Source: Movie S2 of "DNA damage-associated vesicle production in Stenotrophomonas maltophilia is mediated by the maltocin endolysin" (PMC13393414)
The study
The authors expose a clinical strain (44/98) to DNA-damaging drugs and test whether LysSM, a predicted cell wall-degrading endolysin encoded by the gene mal in a phage tail-like (maltocin) gene cluster, plays a part in cell lysis and vesicle production.

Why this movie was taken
To follow LysSM in live cells after a high dose of norfloxacin (10 µg/mL), a DNA-damaging fluoroquinolone. The mal:egfp strain carries LysSM with a C-terminal eGFP tag (green); there is no membrane marker. Cells lie on a poly-L-lysine-coated dish; the drug was put on for 1 min and removed. Spinning disk confocal, one panel, ambient temperature. The printed clock runs from 00:00 to 03:04, apparently min:s, so about 2 s per frame over 93 frames (the methods say 5 s). Imaging covered up to 1 h after exposure; where this clip falls in that hour is not stated. The white arrow marks an example chosen by the authors. Scale bar 5 µm.

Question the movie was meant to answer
Do the amount and location of LysSM-eGFP in the cells change over time after norfloxacin, and if so, how?

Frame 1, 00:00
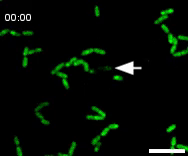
*Stenotrophomonas maltophilia* is a Gram-negative rod, whose thin peptidoglycan wall between two membranes holds it against turgor. This strain carries a maltocin cluster, genes for a phage tail-like particle that has no secretion route and is generally thought to leave by bursting its producer. In related systems, an endolysin such as LysSM collects harmlessly in the cytoplasm until a holin opens the inner membrane and lets it reach the wall. Norfloxacin traps gyrase and topoisomerase IV on DNA, and the resulting breaks typically activate RecA and the SOS response, which can switch on such clusters. The movie asks whether LysSM-eGFP then changes in amount or place.

At this moment most cells, short rods of about 1.5–2 µm lying singly or in chains, already hold LysSM-eGFP along their whole length, with mild unevenness and no consistent rim or polar focus. That fits a mainly cytoplasmic pool, though cells this small, without a membrane marker, cannot exclude some at the envelope. How much of it the drug induced cannot be judged without an untreated comparison. The arrowed cell differs, with only faint, patchy signal: it may express little LysSM, have already leaked it, or lie partly out of focus. Later frames should help separate these.

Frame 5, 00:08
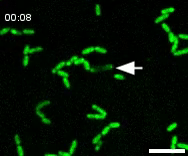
Over these eight seconds the cells keep their LysSM-eGFP in place: no rod visibly rounds up, bursts or empties, and the signal still fills the cell bodies without a consistent rim. Through 00:06 the levels hold steady. Nearly all cells then look brighter at 00:08, but the background rises in the same step. New LysSM cannot explain this, because translation and eGFP chromophore maturation take minutes, so a change in detection or display is more likely.

That step makes the arrowed cell easier to read. It contains weak LysSM-eGFP along a continuous, rod-like body reaching toward the end of the chain, with more at the pole beside the arrow. The earlier patchiness was therefore at least partly a detection limit. The rod-like outline suggests the cell has not collapsed, though low expression, earlier leakage or tilt out of focus all remain possible. The polar enrichment could be LysSM beginning to gather there, but its sharpness appears in only one frame and needs to persist.

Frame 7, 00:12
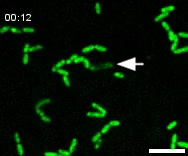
The arrowed cell does not go on building up LysSM at its pole: the sharp point of 00:08 has softened by 00:10, so it was a one-frame fluctuation. What stays is a lasting bias. From 00:10 to 00:12 the half of the cell nearest the arrow holds about twice as much LysSM-eGFP as the rest of the body, and the spot where the cell meets the chain stays too. Apart from that single peak neither pole nor body dims, so nothing suggests that the enzyme is leaking out over these seconds. The cell keeps its rod-like outline, with no visible swelling or burst.

The other cells hold their LysSM-eGFP throughout their bodies, so their envelopes probably still retain it. A faint speck appears in the open space at 00:10 and is almost gone at 00:12. It could be a cell, vesicle or fragment brushing the focal plane, but no cell is seen releasing it.

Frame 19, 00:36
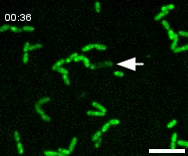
The arrowed cell holds its small amount of LysSM-eGFP, with the same three parts as before: a compact spot at the end joining the chain, a dim middle, and an uneven patch at the free pole about twice as bright as the middle. The labelled middle is also broader than in its neighbours, about 0.8 µm against 0.65 µm across, with a flatter profile. No dim axis with two brighter margins can be made out. One possibility is a cell that lost most of its cytoplasmic LysSM before the clip and keeps a remnant near its envelope, because a thin shell blurred by the microscope would look broad and flat like this. A slightly swollen cell with a weakly filled cytoplasm would look much the same, and partial defocus could add to the width.

The neighbours remain filled rods and none bursts. The brighter ones have dimmed together by roughly a sixth since 00:12, more likely bleaching or focus than loss of LysSM, while the arrowed cell has not. A faint, diffuse patch returns from about 00:24 where the speck flashed at 00:10, and it lingers. A loosely attached object, such as a cell, vesicle or debris near the focal plane, would do this. No cell is seen shedding it.

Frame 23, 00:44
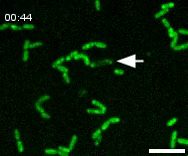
The arrowed cell keeps its small LysSM-eGFP pool and rod outline, with no burst or refilling. The spot where it meets the chain and the weaker, broad middle recur in every frame, so this uneven distribution is real rather than noise. The middle stays wider and flatter than in neighbouring rods, which fits LysSM lying near the envelope of a depleted cell, but separate margins cannot be told apart and a faintly filled, slightly swollen cell would fit too. At 00:42–00:44 the patch at the free pole breaks into two points. They need to persist before they count as clusters.

The diffuse patch in open space becomes clearer by 00:42–00:44, and it holds its place relative to nearby cells as the whole field shifts, as does a small speck beyond the arrow. A free nanoscale vesicle would diffuse away within seconds, so both are probably stuck to the dish or tethered: debris, adherent vesicles, or, for the patch, a cell partly out of focus. Neither is seen leaving a cell. Neighbouring rods remain filled, so most envelopes still appear to retain LysSM.

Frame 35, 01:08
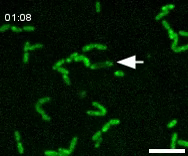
The arrowed cell stays in a stable, LysSM-poor state for these 24 seconds: it neither fills evenly, empties nor visibly changes shape. Its middle keeps the same weak signal and the same breadth, wider than its neighbours. The sharp foci within the cell argue against simple defocus. A depleted cytoplasm with residual LysSM-eGFP near the envelope therefore remains a fair reading, perhaps bound to peptidoglycan, its predicted substrate. It is not proved, since no dim axis is resolved, and eGFP cannot show whether the enzyme is cutting. If the cell did lose its contents, a rod-shaped wall evidently survived.

At its free pole, LysSM stays enriched as a patch that varies between one and two points in the same two places as at 00:44. The pole holds its level while the brighter neighbours, still filled and intact, have now dimmed by about a quarter since 00:12, which suggests bleaching. The polar pool therefore either bleaches less or is being topped up. The diffuse patch in open space also stays put, consistent with attached material.

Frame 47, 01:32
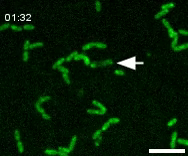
The arrowed cell still shows neither lysis nor an evenly refilled interior. From about 01:20 the polar signal often reads as a grainy patch along much of the half nearest the arrow, and by 01:32 a dim stretch separates it from the spot at the chain. Beneath that flicker the free pole has gained about a tenth since the first minute, and the middle slightly, while the brighter neighbours have lost about a third since 00:12. LysSM in this cell may therefore be rising slowly rather than merely persisting, although bleaching of the neighbours makes up most of the contrast so far. The middle stays too narrow to tell an envelope pool from a little enzyme left in the cytoplasm.

From the chain spot to its free pole this body spans roughly 3 µm, longer than most neighbours. It could be an elongated cell, as SOS-blocked division can produce, or two adjoining cells, with the spot belonging to the second.

Neighbouring rods keep their LysSM without bursting. The diffuse patch fades and wavers around one place, consistent with loosely tethered material near the focal plane.

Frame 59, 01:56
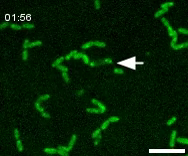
The arrowed cell keeps its remaining LysSM-eGFP unevenly placed, and that says something about how mobile the enzyme is. Free GFP diffuses at about 3–14 µm²/s in the E. coli cytoplasm (PMC3182251), so a soluble protein should cross this cell within a second or two, yet the free pole stays about twice as bright as the middle throughout. The polar LysSM is therefore probably bound or clustered, or confined by a septum or a cytoplasm shrunken toward the pole. Clumps of the tagged protein kept out of the middle by the nucleoid would also sit here, as protein aggregates do in E. coli (PMC3636022).

The pole now gains more clearly. Averaged over 01:36–01:54 it is about a fifth brighter than in the first minute, and the chain-end spot has risen by a similar amount, while the brighter neighbours stay about a third below their early level. The sharper peak at 01:56 is extra: it fades again in other frames, and the diffuse patch also looks crisper then, so focus probably contributes to it. Better focus could also explain some of the slower rise.

Neighbours stay filled and intact, with no cell-wide loss or visible lysis.

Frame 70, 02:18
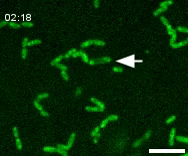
The arrowed cell carries more LysSM-eGFP at its free pole: by 02:10–02:18 the pole is roughly 40% brighter than in the first minute and has caught up with the average level of its neighbours, which have not gained as much. The chain-end spot has risen too, and so has the dim body between them, by about a third. So the rise is not confined to the ends. The body stays broad and flat in profile, without a resolved dim axis, which still leaves envelope-bound enzyme and a weakly filled, wider cell as alternatives. The body runs on with no obvious crosswall, so one elongated cell now seems likelier than two adjoining ones. Better focus could contribute to the gain, but the cell's width does not shrink as it brightens.

Other LysSM-containing cells drift in from the medium near the lower chains. They appear as blurs at 02:08, and one brightens and moves by 02:14. By 02:18 a rod pair is becoming sharper beside a diffuse haze, which is probably another cell out of focus rather than a lysis cloud, since no settled cell bursts. The wavering patch in open space looks similar, so it may be a loosely tethered cell too. Settled neighbours stay filled.

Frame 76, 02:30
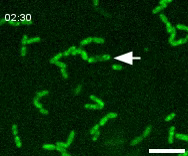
The arrowed cell concentrates LysSM-eGFP at its two ends, and both keep brightening: the spot at the chain, and a patch about 1 µm long at the free pole, where two bright points flank a darker centre at 02:28. The polar patch is now about half again as bright as in the first minute. The body between them remains dimmer than the ends, with no margins that can be followed, but it is gaining in proportion. A polar patch with separate points fits LysSM bound or aggregated in clusters, or enzyme lining a shrunken polar cytoplasm. The long, dimmer stretch between the ends leaves it open whether this is one elongated cell or two. No lysis is seen.

The rod pair near the lower chains sharpens in place, so those cells have probably settled. A faint, shifting streak near the uppermost cell from 02:26 is probably another drifting chain. The patch in open space now looks like a short rod, favouring a tethered cell. Settled neighbours retain their LysSM.

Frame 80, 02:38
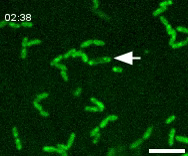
The arrowed cell's polar LysSM now resolves into two steady foci about 0.55 µm apart, one near the tip and one further in, with a clear dip between them. Both lie where points flickered earlier, and the inner one has brightened until it matches the outer. Two fixed foci in one pole fit clusters or aggregates, or enzyme bound at separate sites on the polar wall, better than a freely diffusing pool. The body joins them to the chain-end spot as a weaker band, sometimes stronger along its lower side, without a resolved dim axis. The whole cell is now brighter than in the first minute, but it neither bursts nor fills evenly.

The haze near the lower chains changes place and shape within seconds, briefly looking rod-like at 02:36, which supports a drifting cell over a lysis cloud. The streak by the uppermost cell firms into a dim rod beside it, probably settling. Settled neighbours stay filled, although one curved chain that started weakly labelled has also brightened by about a quarter, so a slow gain is not unique to the arrowed cell.

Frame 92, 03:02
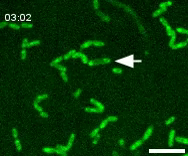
The arrowed cell keeps its uneven LysSM-eGFP for another 24 seconds, with a compact spot at the chain, two polar foci and a weaker body between. The rise at the free pole has levelled off: it is only slightly brighter than at 02:30, while the body goes on gaining a little. By 03:02 weak signal spans the middle fairly evenly. Some enzyme could therefore lie in the cytoplasm, or an envelope pool too fine to resolve could be filling the profile. The two foci stay put, so binding, clustering or confinement remains likelier than free diffusion. Beside the brighter neighbours, both ends look about twice as bright as at 00:12, partly because those neighbours have dimmed.

The haze near the lower chains gives way to a small rounded body, probably a cell seen end-on, and the rod pair beside it brightens as it settles. A curved strand about 7 µm long drifts in near the uppermost cells by 02:58–03:02; it could be a chain or a division-blocked filament. Settled neighbours stay filled, with no visible lysis.

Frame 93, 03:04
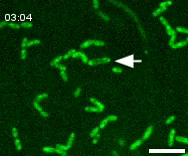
The arrowed cell ends with LysSM-eGFP in a chain-end spot, two foci at the free pole and a broad, weaker body with a small bright point in it. This frame shows no resolved dim axis, so a peripheral, perhaps wall-bound, pool remains possible but rests on the body's flat, wide profile (about 0.8 µm against 0.65 µm), which a slightly swollen cell would share.

Across the clip, this cell goes from faint and patchy to clearly outlined. Since the display step at 00:08 its pole and body have gained 60–75% and its chain-end spot about 40%, while the brightest settled neighbours have lost about a third. Slow gathering of LysSM could explain that. So could the cell settling into focus, and three minutes leaves little time for new eGFP to be made and mature. It never visibly bursts.

Settled neighbours still hold LysSM throughout their bodies, so no synchronous redistribution is seen. A weakly labelled curved chain has brightened as well, by up to about a third at its dimmest cell, so some of the gain may belong to dim cells in general. The rounded body near the lower chains dims within two seconds, so it is still moving through focus, and the long strand remains blurred, probably unsettled.

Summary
*S. maltophilia* keeps its turgor in check with a thin peptidoglycan wall. Related endolysins often stay in the cytoplasm until the inner membrane opens. From 00:00 most rods hold LysSM-eGFP throughout their bodies, fitting a largely cytoplasmic pool, and settled cells keep it to 03:04 without visible lysis. For comparison, *P. aeruginosa* cells lysed by their pyocin endolysin turn from rod to round within 5–10 s before bursting (PMC4834629). Nothing like that happens here.

The arrowed cell behaves differently. It is faint and patchy at 00:00 and a dim rod once the display step at 00:08 unmasks it, already about twice as bright at its free pole as along its body, with a separate spot where it meets the chain. It holds steady for about the first minute, then brightens from about 01:10. By 02:20–03:04 its pole and body are 60–75% brighter than just after 00:08 and its chain-end spot about 40%, while the brightest settled neighbours have lost about a third. From about 02:30 the polar signal resolves into two steady foci about 0.55 µm apart. From about 02:08 other cells drift in and some settle.

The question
Partly. In the arrowed cell LysSM-eGFP appears to increase and to stand out as foci near both ends: compare 00:12, 01:08, 01:56, 02:30 and 03:04. The body gains as much in proportion as the pole, so the pattern that was already there grows stronger; enzyme is not seen moving from body to pole. The body looks broad and flat (about 0.8 µm across, neighbours about 0.65 µm). That fits a thin shell of LysSM near the envelope or a slightly swollen cell. Separate margins around a dim axis are not resolved.

How much of the gain is real is uncertain. Bright cells fade and dim ones rise in general: a weakly labelled curved chain gains up to about a third, the stationary speck gains about 70%, and in the companion movie of the same treatment dim cells also rise while bright ones fade. The arrowed cell exceeds cells of similar starting brightness only modestly, and better focus could help. The background climbs evenly over the whole field and climbs in the companion movie too, so it does not point to local release. The companion movie's legend also describes polar foci of LysSM. Neither movie has an untreated control, so norfloxacin is not shown to be the cause. New synthesis is an unlikely sole source over three minutes, though already-made protein could mature and the clock is uncertain. No lysis or vesicle release is seen.

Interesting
1. The arrowed cell may be a damaged or swollen cell whose wall binds LysSM. Its low content, its width and its brightening fit this, but do not prove it. An endolysin from a related maltocin has an N-terminal hydrophobic region (PMC4656821), and some phage endolysins with such a segment are exported to the inner membrane without a holin (PMC9239132), so LysSM could reach the envelope before lysis. Confidence is low. Test with propidium iodide, a membrane dye, super-resolution imaging and a binding-dead mutant.

2. LysSM stays uneven, with two fixed polar foci and a chain-end spot, although free GFP should mix within seconds (PMC3182251). It could be bound at the wall, held in a shrunken cytoplasm, or clumped and excluded by the nucleoid, as protein aggregates are at *E. coli* poles (PMC3636022). I am fairly sure of the foci, but not their cause. Photobleaching recovery, a fluorescent D-amino acid wall label, a nucleoid stain and a free-eGFP control would help.

3. A small speck beyond the arrow keeps its place from 00:00 to 03:04, apart from shared field drift. It could be an adherent vesicle carrying LysSM or a wall fragment. Its persistence is clear; its identity is a guess. Its own brightening warns against reading every rise as new enzyme. Membrane dye and correlative electron microscopy could identify it.

